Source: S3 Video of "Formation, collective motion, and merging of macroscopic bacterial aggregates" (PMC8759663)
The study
The authors mix the bacterium Enterobacter cloacae (strain Ecc1, a wild pond isolate) evenly into soft minimal (M9) agar with glucose, where the cells gather into dense spots called aggregates. They film the spots on large dishes, image single cells at high magnification, and build an agent-based simulation.

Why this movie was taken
It is part of the microscopic description of cells in and around an aggregate. The culture was set in a small coverslip-bottomed Lab-Tek chamber and kept at room temperature for about 24 h, until aggregates were visible. About 5% of the inoculated cells express RFP (red); the rest are unlabelled and not seen in this channel. Regions of high cell density have higher red fluorescence. Single panel, RFP channel, 100X oil objective, one segment of one aggregate's boundary. The solid yellow line was drawn by the authors to mark the aggregate's edge in each frame. One frame per minute, 80 frames; clock in hours:minutes, 00:00 to 01:19. Scale bar 40 µm.

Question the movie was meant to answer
What happens at the boundary of an aggregate over time, and what do individual cells near it do?

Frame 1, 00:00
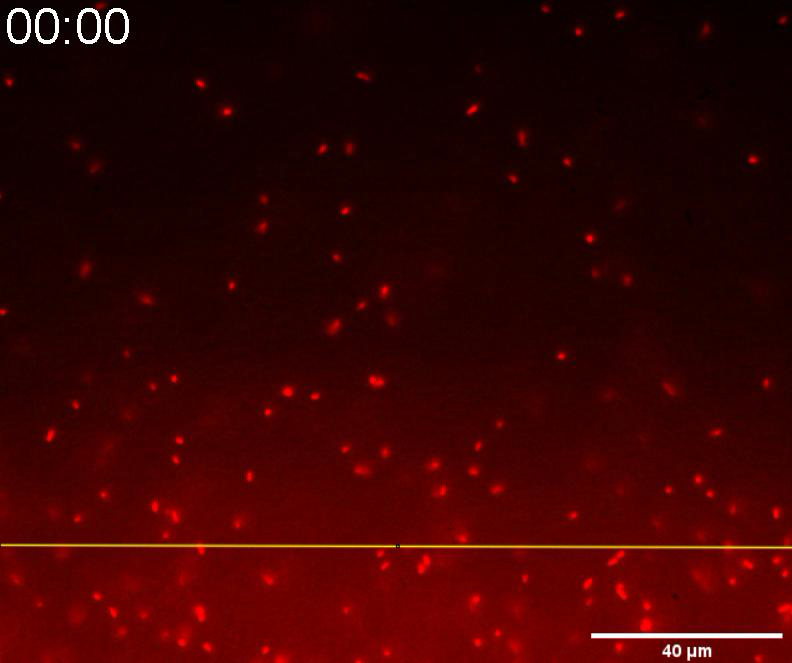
Enterobacter cloacae is a rod-shaped bacterium that swims with flagella, here embedded in soft agar, a water-filled mesh with pores wide enough to swim through but narrow enough to trap cells for a while. Glucose feeds growth. In relatives such as E. coli and Salmonella, cells can gather by chemotaxis toward attractants they excrete themselves. Whether that, local growth or sticking together holds this aggregate is not something one frame can tell. The movie probes whether the edge stays put, spreads or retreats, and whether cells there swim, sit trapped or divide.

After about a day, the aggregate is already established. RFP cells crowd below the authors' line, toward the aggregate interior, and thin out with distance beyond it. The edge is a gradient rather than a wall: fluorescence and cell number fall off over tens of micrometres, and many cells already lie outside the line. Since only about 5% of the inoculum carries RFP, each visible cell stands for roughly twenty, so the gaps between them are not empty. The diffuse glow probably comes from cells above and below the focal plane, so it also reports density. Cells appear as separate short rods or dots in varied orientations, without obvious large clumps. Motility cannot yet be judged.

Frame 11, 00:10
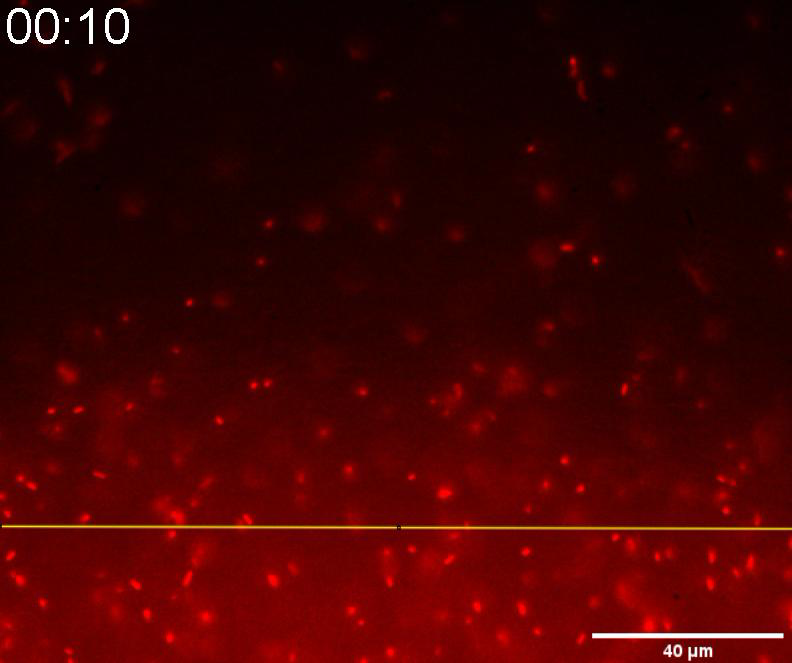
The cells separate into exchanging swimmers far out and held cells near and inside the edge, and the held zone already extends past the authors' line. More than about 40 µm outside, RFP cells are rearranged almost completely from one minute to the next, most likely by swimming through the agar pores; short streaks may be cells moving during the exposure. Inside, about nine in ten cells are still in place a minute later. Of about twenty cells that hold for nearly all ten minutes, a third lie outside the line. Holding is patchy: along one flank it reaches about 30 µm out, while along the other it stops near the line. These fixed cells argue against bulk drift of the gel.

Some swimmers now visibly stop. A close pair of rods about 13 µm outside, absent at 00:03, is in place at 00:04 and holds to 00:10 while one rod pivots. Abrupt arrival fits a swimmer stopping better than a slow shift into focus.

The authors' edge advances about 4 µm toward these cells. What stops them is open: trapping in the mesh, adhesion to neighbours or glass, or loss of flagellar drive.

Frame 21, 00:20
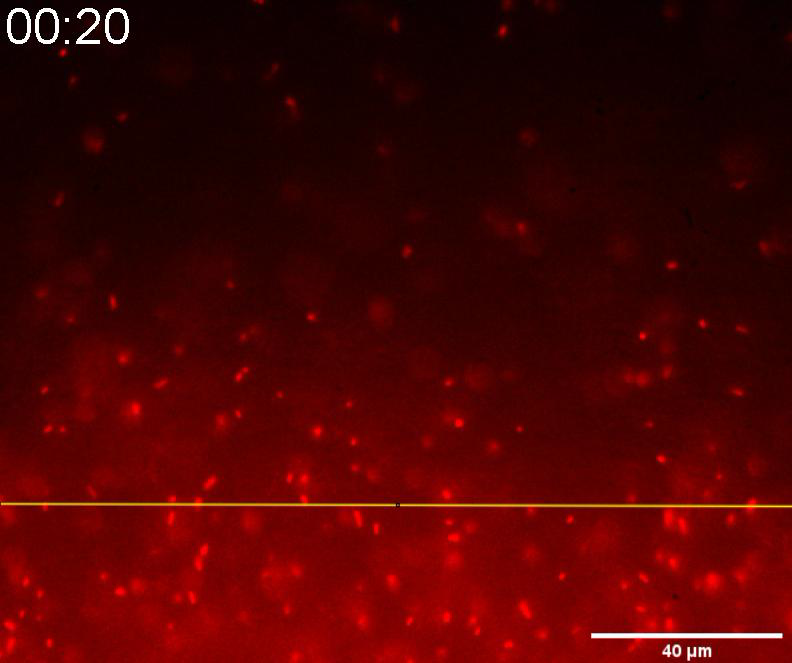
The margin now both holds and loses cells, so stopping can be reversible. The clearest new stop is an RFP cell absent at 00:14 that is in place at 00:15, about 10 µm outside the edge beside two others, and keeps its spot to 00:20. Those two neighbours, about 3 µm apart, sharpen gradually from faint blurs already there at 00:10. They were therefore probably held cells shifting into focus rather than fresh arrivals. Other bright cells gather at the margin around 00:17 to 00:18 and are gone by 00:20, so some stops are brief, as expected if the mesh traps a swimmer until it reorients.

Several rods at and below the edge stay fixed, while the cells farther out keep exchanging. The authors' edge hardly moves until 00:17, then advances about 5 µm by 00:19, passing at least three cells that hold their places 2 to 4 µm outside it. The diffuse glow spreads farther, about 10 to 13 µm outward, so density is building in the outskirts ahead of the line. Arriving cells probably supply it, though cells above and below the focal plane contribute.

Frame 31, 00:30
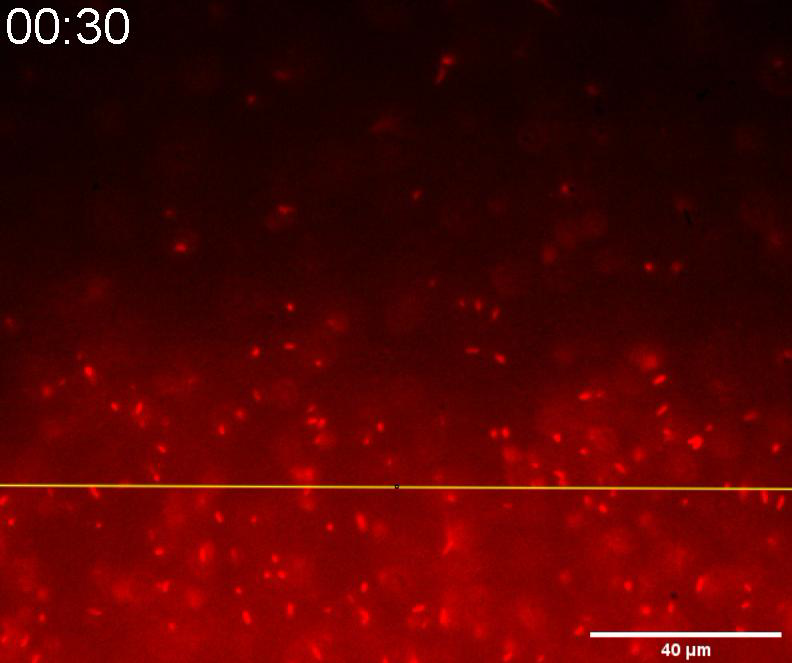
The zone of held cells now extends along the flank where cells had still been exchanging almost up to the edge. Two rods there, about 16 and 22 µm outside the edge, keep their positions and orientations from 00:27 to 00:30, while cells farther out are replaced every minute. By 00:28 to 00:30 more RFP cells crowd around them and the diffuse glow there rises. An earlier gathering nearer the edge, at 00:23, had largely dispersed by 00:25, so retention is still uncertain. Along the whole segment the glow hardly spreads in these ten minutes, so this filling is local.

The authors' edge advances about 4 µm, mostly between 00:25 and 00:27. It again passes held cells, and comes to lie between the two close neighbours that sharpened by 00:15, still bright though blurrier.

Arrivals probably dominate the local crowding, since division in ten minutes could hardly produce it. Chemotaxis could supply them and mesh trapping or adhesion hold them, but the movie cannot separate these. Inside, three neighbouring cells sharpen in place from a blur between 00:20 and 00:25 while cells beside them blur. They therefore probably shifted in depth rather than arrived.

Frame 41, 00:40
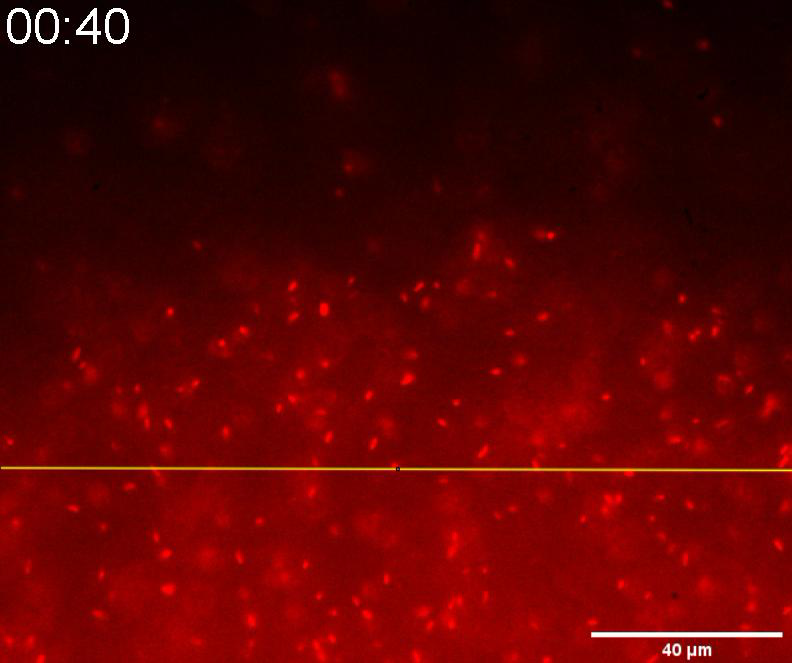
RFP cells are now being held in a broad zone along the whole edge, so retention there looks firmer than the earlier short-lived gatherings suggested. About twenty cells outside the line hold from 00:32 or 00:33 to near 00:40. Among them are two neighbouring rods about 40 µm beyond the edge that stay side by side. One of this pair turns briefly at 00:37 without leaving its spot, as a motile cell caught in the mesh or tethered by one end might, though passive jostling is possible. The images at 00:33 and 00:34 are the same, so they count as one observation.

Retention is still selective: the crowd around the rods noted at 00:30 has largely thinned by 00:32, and cells beyond the zone keep exchanging. By 00:40 many cells and a stronger glow fill the outskirts, with the glow spreading about 10 to 15 µm outward, too fast for division to explain. Arriving swimmers that stop more often than they leave would, and excreted attractant could supply them, but this is inferred.

The authors' edge lags behind, advancing about 4 µm, mostly between 00:36 and 00:38.

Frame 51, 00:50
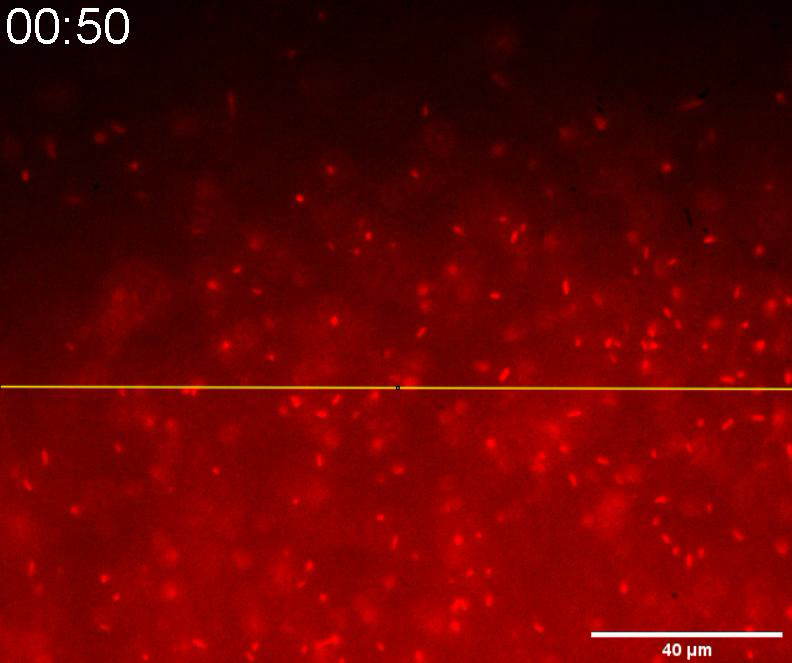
The aggregate takes in the cells held in its outskirts, and single cells now show it clearly. The authors' edge moves about 17 µm outward in ten minutes, against about 4 µm in each of the two intervals before, pausing from 00:47 to 00:49 before a 5 µm step. Of 27 cells followed in place outside the line, 19 are overtaken without moving appreciably. Inside, an arc of RFP cells also stays in place, so the aggregate or gel is not sliding outward. The glow spreads about 13 to 15 µm, much as in the previous ten minutes, so part of the surge is the line catching up with density already built ahead.

Recruitment continues. Beside a cell already in place at 00:40, roughly 23 µm outside the edge, a second rod holds from 00:43 and a third from 00:45; all remain at 00:50, now only 5 to 11 µm outside. Cells that appear abruptly and then stay do so mostly 15 to 40 µm ahead of the edge, while farther cells keep exchanging.

Probably arriving swimmers stop near stopped cells, through shared attractant, adhesion or a tighter patch of mesh; growth is too slow to move the edge this fast. Retention remains incomplete: some cells seen outside at 00:40 have left or lost focus.

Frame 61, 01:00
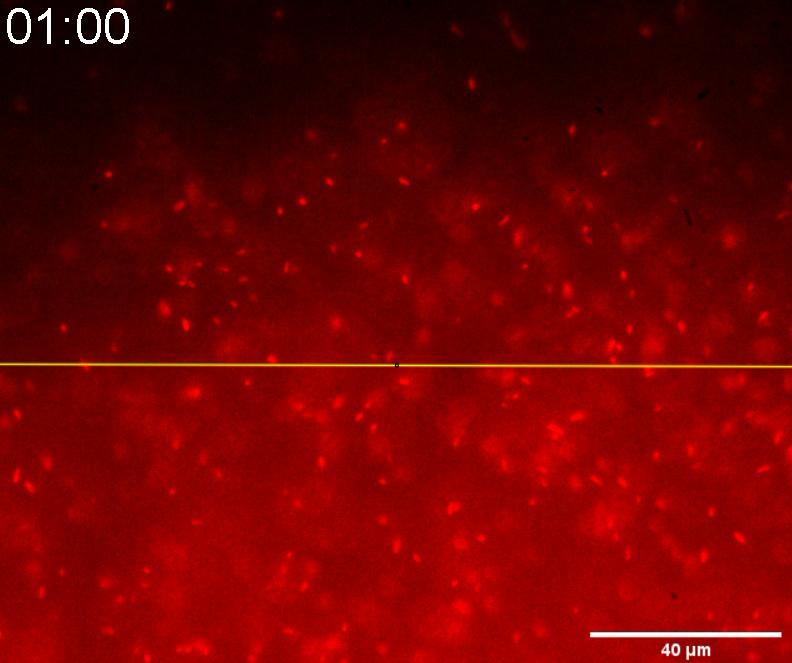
The aggregate extends its zone of held cells farther out while its edge advances more slowly. The clearest sequence is about 32 to 38 µm beyond the present edge: one RFP cell stays in place throughout, a second appears beside it by 00:52 and a third by 00:57, and all three still hold at 01:00. Another cell holds about 50 µm out from 00:56. Swimmers probably keep stopping ahead of the edge, as shared attractant, adhesion or tight mesh could each explain.

A denser group of about a dozen cells gathers closer to the edge late on. One has held since 00:58, but the others were rearranged between 00:58 and 01:00, so this may be another transient crowd.

The authors' edge advances about 5 µm, yet the glow still spreads about 7 to 10 µm, so density keeps building ahead even though the line slows. Inside, the arc of cells persists to 00:57 and then blurs in place, one cell after another, while a neighbouring rod stays sharp. Those cells probably shifted in depth rather than left, so this does not show that incorporated cells escape.

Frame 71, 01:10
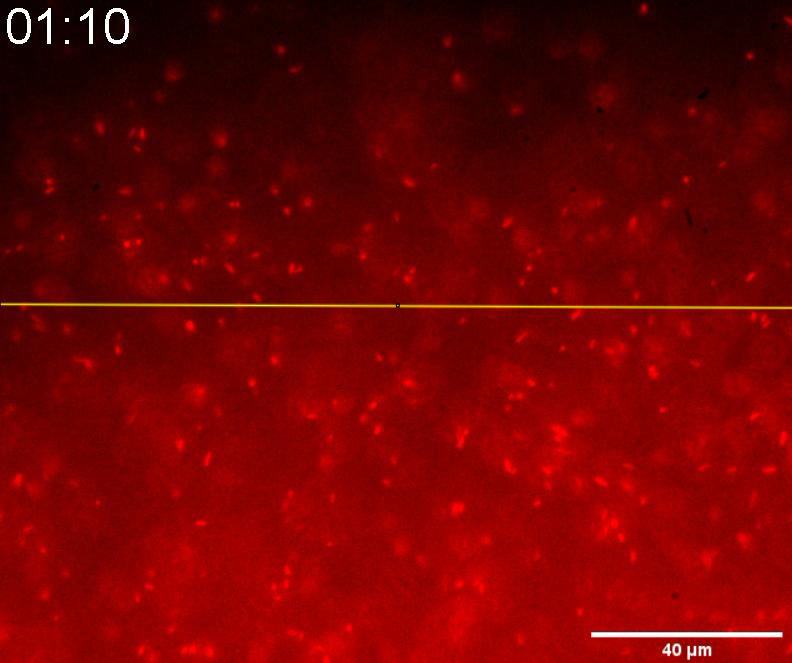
The aggregate again takes in cells that had already stopped outside it. One rod about 8 µm outside the edge at 01:00 keeps its place throughout while the authors' edge passes it around 01:07, leaving it about 4 µm inside; about nine other held cells are overtaken the same way. The edge advances about 13 µm, fairly steadily after 01:02, while interior cells stay nearly fixed, so the aggregate is not sliding outward. The glow spreads less, about 3 to 7 µm, so the line is now partly catching up with cells and density laid down earlier.

The crowd seen near the edge at 01:00 is partly lasting: several of its cells hold to 01:10. Farther out, two of the earlier trio remain, but the third is gone. Swimmers keep supplying the zone: cells gather about 13 µm ahead of the 01:10 edge from 01:03, with some rearrangement, and a close pair holds about 25 µm ahead from 01:07.

Growth at this edge therefore probably proceeds by stopping first and crowding later. Excreted attractant could bring swimmers in, with trapping or adhesion holding them, but the movie still cannot separate these.

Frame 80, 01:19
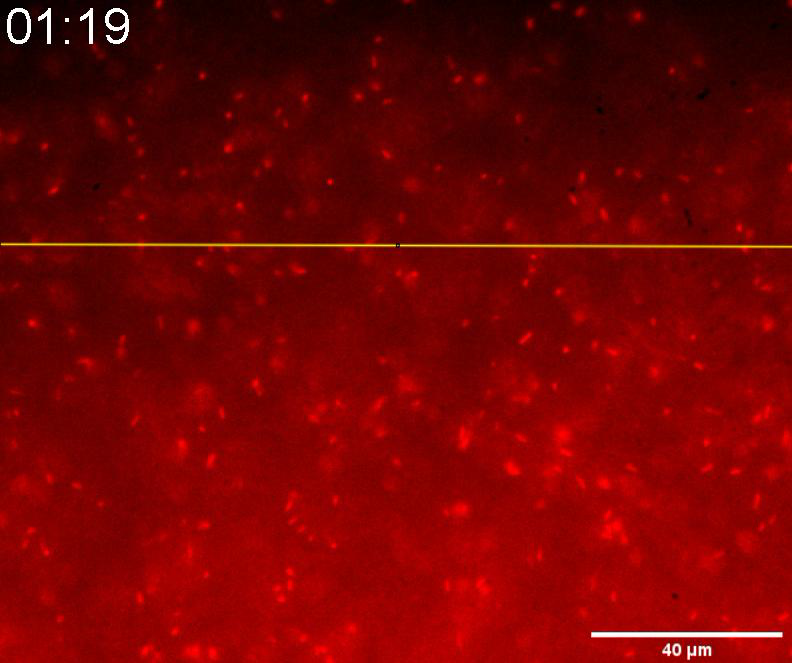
The aggregate keeps taking in cells that had already stopped in front of it. The authors' edge advances about 12 µm, mostly by 01:16, then nearly stalls. It passes about six RFP cells that stood 3 to 9 µm outside and hardly move, leaving them 4 to 10 µm inside, while rods deeper in also keep their places. The glow spreads only about 2 to 6 µm, so the line is again catching up with what was already there.

Recruitment continues ahead. The close pair noted at 01:07 persists, now about 12 µm from the edge, and a bright cell absent at 01:12 appears by 01:13 and holds about 20 µm out. Other cells still exchange. A curved interior row, faint at 01:10, is sharp at 01:19, so lost sight need not mean departure.

Across the movie the edge moves roughly 63 µm, unevenly. Swimmers progressively stopping ahead of it, rather than division or bulk expansion, best explains this; attraction, mesh trapping, adhesion and loss of flagellar drive remain unseparated.

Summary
Enterobacter cloacae turns from a swimming population into a mostly stationary one in the outskirts of the aggregate, and the edge moves outward over the stopped cells. From the first minutes, RFP cells far out are replaced almost every minute, about nine in ten inside stay put from one minute to the next, and some already hold outside the line, along one flank only. By 00:32 to 00:40 the held zone spans the whole segment and reaches about 40 µm ahead. The authors' edge advances about 16 µm by 00:40 and about 47 µm more by 01:19. It passes single stationary cells from the second ten minutes on, 19 of them between 00:40 and 00:50. The glow rises about 2.5- to 3.5-fold 40 to 70 µm ahead of the first edge, against about 1.5-fold inside.

Arriving swimmers most likely supply this. Cells that appear abruptly and stay do so ahead of the edge, and fixed cells argue against bulk sliding. Division probably adds little on this time scale. In relatives, excreted attractants gather cells; here attraction, mesh trapping, adhesion and loss of flagellar drive remain unseparated.

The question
The boundary moves outward about 63 µm in 79 minutes, as comparing 00:00, 00:40, 01:00 and 01:19 shows. Cells farther out keep exchanging, cells nearer the edge increasingly stay put, and the aggregate then incorporates them. The best single-cell evidence is at 00:40 to 00:50 and 01:00 to 01:10, when the edge overtakes cells that hardly move. Some stops are brief, as at 00:17 to 00:20.

The movie answers clearly that the edge advances and cells there are held, but only partly how. One-minute intervals miss swimming tracks, depth changes mimic arrivals and departures, and the edge is hand-drawn. Only one segment is seen: another movie of this study follows an edge that retreats about 22 µm in 137 minutes. The advance here could therefore mean growth of the whole aggregate or its displacement.

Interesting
First, recruitment happens ahead of the edge, not at it. Of about 65 cells that appear abruptly and then hold at least eight minutes, nearly all do so 5 to 45 µm outside the line; inside, new cells sharpen gradually, as depth shifts would give. The line speeds up after 00:40, but the glow spreads about 30 to 40 µm before 00:40 and about 30 to 35 µm after, so no real acceleration is shown. Confidence is moderate to high for where cells stop; that stopped cells attract others is a guess. Chemoreceptor mutants, or an added uniform dose of candidate attractant, would test it.

Second, holding is long. Some cells stay for 30 to 40 minutes, and those held at least eight minutes almost never vanish abruptly; they blur in place. E. coli in another porous medium was trapped for about 0.4 to 40 seconds (PMC6502825), so ordinary pore trapping seems too brief, and adhesion, tighter mesh or loss of flagellar drive more likely. Yet a held rod turned in place at 00:37, so some may still have working flagella. Confidence is low. Fast imaging with labelled flagella, in several agar concentrations, would distinguish these.

Third, short curved rows of RFP cells lie inside the aggregate, one at 00:40 to 00:57 and another at 01:19, although only about 5% of the inoculum was labelled. They could be sisters from one trapped ancestor, implying slow growth inside, or a chance grouping at a pore wall. Confidence is low to moderate. Two-colour mixed inocula and hours-long lineage tracking would tell.

